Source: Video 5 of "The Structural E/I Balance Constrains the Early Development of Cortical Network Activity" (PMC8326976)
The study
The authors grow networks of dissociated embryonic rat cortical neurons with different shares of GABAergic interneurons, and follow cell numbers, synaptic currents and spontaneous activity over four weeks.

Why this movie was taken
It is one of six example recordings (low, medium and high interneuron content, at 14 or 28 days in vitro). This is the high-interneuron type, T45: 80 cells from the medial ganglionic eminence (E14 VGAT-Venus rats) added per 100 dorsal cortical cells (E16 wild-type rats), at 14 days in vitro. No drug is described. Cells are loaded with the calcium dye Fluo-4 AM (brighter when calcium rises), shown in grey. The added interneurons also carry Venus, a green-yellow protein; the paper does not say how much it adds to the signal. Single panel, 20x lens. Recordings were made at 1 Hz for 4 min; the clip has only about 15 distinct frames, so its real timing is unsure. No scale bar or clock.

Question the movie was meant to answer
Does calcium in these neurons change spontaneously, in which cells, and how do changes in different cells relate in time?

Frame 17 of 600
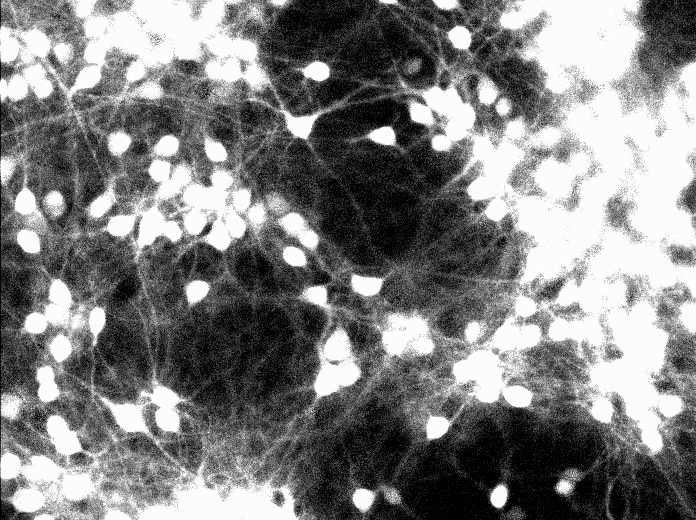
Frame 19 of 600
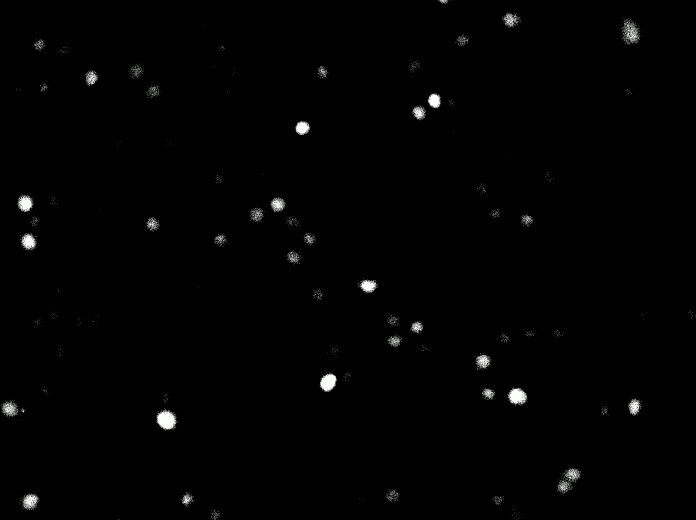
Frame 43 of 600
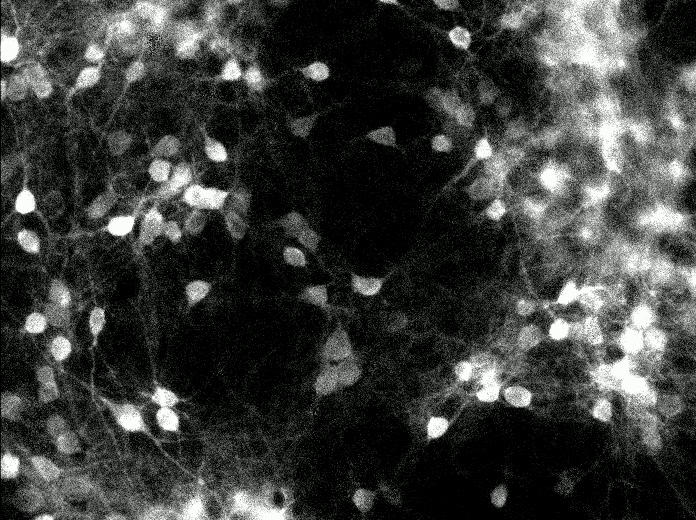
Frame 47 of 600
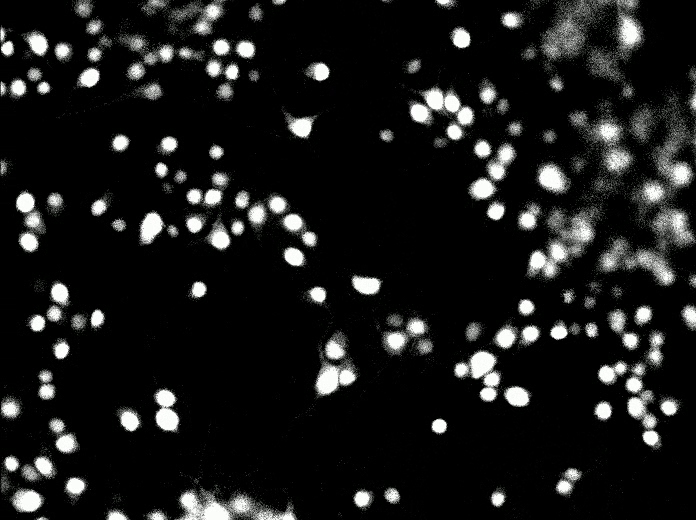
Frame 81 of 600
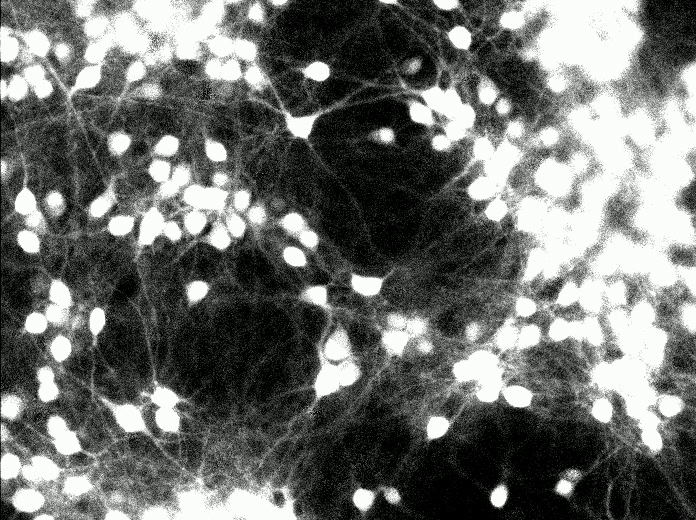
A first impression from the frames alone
A repeatable rank order of early and late calcium responders. Seen: in the unsaturated first image at frame 43 some somata and dendrites are strongly bright while neighbours are mid-grey or absent, and the absent group is bright a second later. Earlier measurement in the notes: brightness rank at 43 and 416 correlates at 0.95. Inference: the cells may keep a fixed recruitment order or fixed calcium kinetics over about two minutes. As bursts are caught at different phases by the 1 Hz sampling, several bursts together could resolve the order more finely than one second. Dye loading and cell thickness could also give a stable ranking.

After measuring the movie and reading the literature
Neurons keep an early-or-late rank across bursts
In a dish of rat cortical neurons, cells whose calcium rises early in one network burst usually rise early in the next, but at one image per second this cannot be fully separated from some cells simply being recruited more weakly.

The deciding test, ranking onset times in fast recordings, cannot be run on this clip, and its nearest substitute weakened the idea: a repeated early-or-late rank is present, but about half of the correlation disappears when each cell's strength of participation is removed (0.73 to 0.40, n=104).

The movie does not show calcium level. The supplement states that it shows F(t+1)-F(t), so bright cells are those whose calcium rose in that second. The few images are nine network bursts in a true 240-second record. Some bursts fall within one second; those at 43/46, 416/418 and 498/501 straddle two and carry timing.

The observation holds. Brightness at 43 and 416 ranks cells alike (0.91, 92 cells), but strong responders would do that anyway. Dividing each cell's first-step rise by its rise in different complete bursts left 0.83 in 118 cells, against 0.07 for complete bursts treated identically. Inside each burst alone, 18 of 26 latest and 14 of 26 earliest cells kept their quarter and 2 swapped.

One correction: much of the second image is nuclei, dark inside grey cytoplasm a second before. Nuclear lag explains most of the visual switch, though not the ranking in cytoplasm (0.80, 110 cells). Few cells are consistently late: 7 of 104 put under 35% of their rise in the first step of both bursts.

Onset order is the likeliest reading, at about 55%. Late cells can finish rising within one second, so they are not multi-second risers. Against it, they also rose less in three bursts, and strength in one burst predicts the early fraction in another (0.73). Weak recruitment and late recruitment are confounded at 1 Hz with falls clipped to black. Spike timing, cell type and mechanism are untested.

It repeats in one of five other movies, T05 at 28 days: 0.84-0.87 in 104 cells, 0.61-0.72 after the strength correction, no swaps. It is weak in T25 at 28 days (0.10-0.42), and the other three do not allow the test.

The paper counts bursts and participants and plots these traces in Images 1-6, but does not rank cells. Electrode studies already report recurring rank orders and stable leaders in such cultures. What remains is a cell-by-cell example in one field, of modest interest. The next step is recording at 50 Hz or faster with a separate Venus image, ranking onsets over many bursts.

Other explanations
1. Fixed cell gain, kinetics, or a stable order of recruitment strength with little onset difference: alive, about 35%. For: the partial of 0.39-0.40 and the smaller rises of late cells. Against: 0.54 remains in 73 cells with near-full size in both bursts, partial 0.61-0.72 in Video 2.
2. Dye loading, thickness, Venus: a fixed offset cancels in a difference movie and a fixed gain in the ratios. It does inflate raw ranks (0.94-0.99 in Videos 2 and 4). About 2% as the whole cause.
3. Nuclear lag: explains most of the visual switch and the nested nuclear sets (23 of 25 cells lit at 18 are among 84 at 318; all 84 among 137 at 501), not the cytoplasmic ranking (0.80, n=110). About 5%.
4. Clipping, drift, splicing: clipping limits accuracy and hides falls; drift negligible. About 3%.

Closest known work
Nearest: PMC5567348 (opened by keyword): spontaneous bursts in rat cortical cultures on electrode arrays fall into a few recurring rank-order classes, with leader sites stable for 15 h. Same: repeated order in spontaneous bursts. Differs: millisecond electrode data, from the fourth week, no set interneuron content. Left as new here: the same tendency seen cell by cell in calcium images at 14 days with many added interneurons, over three bursts.
PMC3704672 (opened): privileged neurons consistently fire early in bursts.
PMC2580731 (opened by keyword): stimulus-specific recruitment order in evoked responses; evoked, not spontaneous.
PMC1950097 (opened by keyword): no measurable delay at the nuclear envelope after uncaging, so the nuclear lag seen here is not explained by it; its cause is untested.

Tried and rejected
Raw brightness rank as evidence: rejected, mostly amplitude (0.94-0.99 in Videos 2 and 4 even where the normalised first step is weak). Nuclear tails at 18/318/501 as an order: nested but nuclear. Wave across the field: plane R2 at most 0.06, though neighbours resemble each other (0.62). Nuclear size: -0.14 to -0.27. 498 over complete burst as pure timing: rejected, late cells also rose less there. Separating onset from strength: attempted, only partly successful. Finer than one second by combining phases: three usable bursts and clipped values, not attempted as absolute times. Video 6: unreliable.

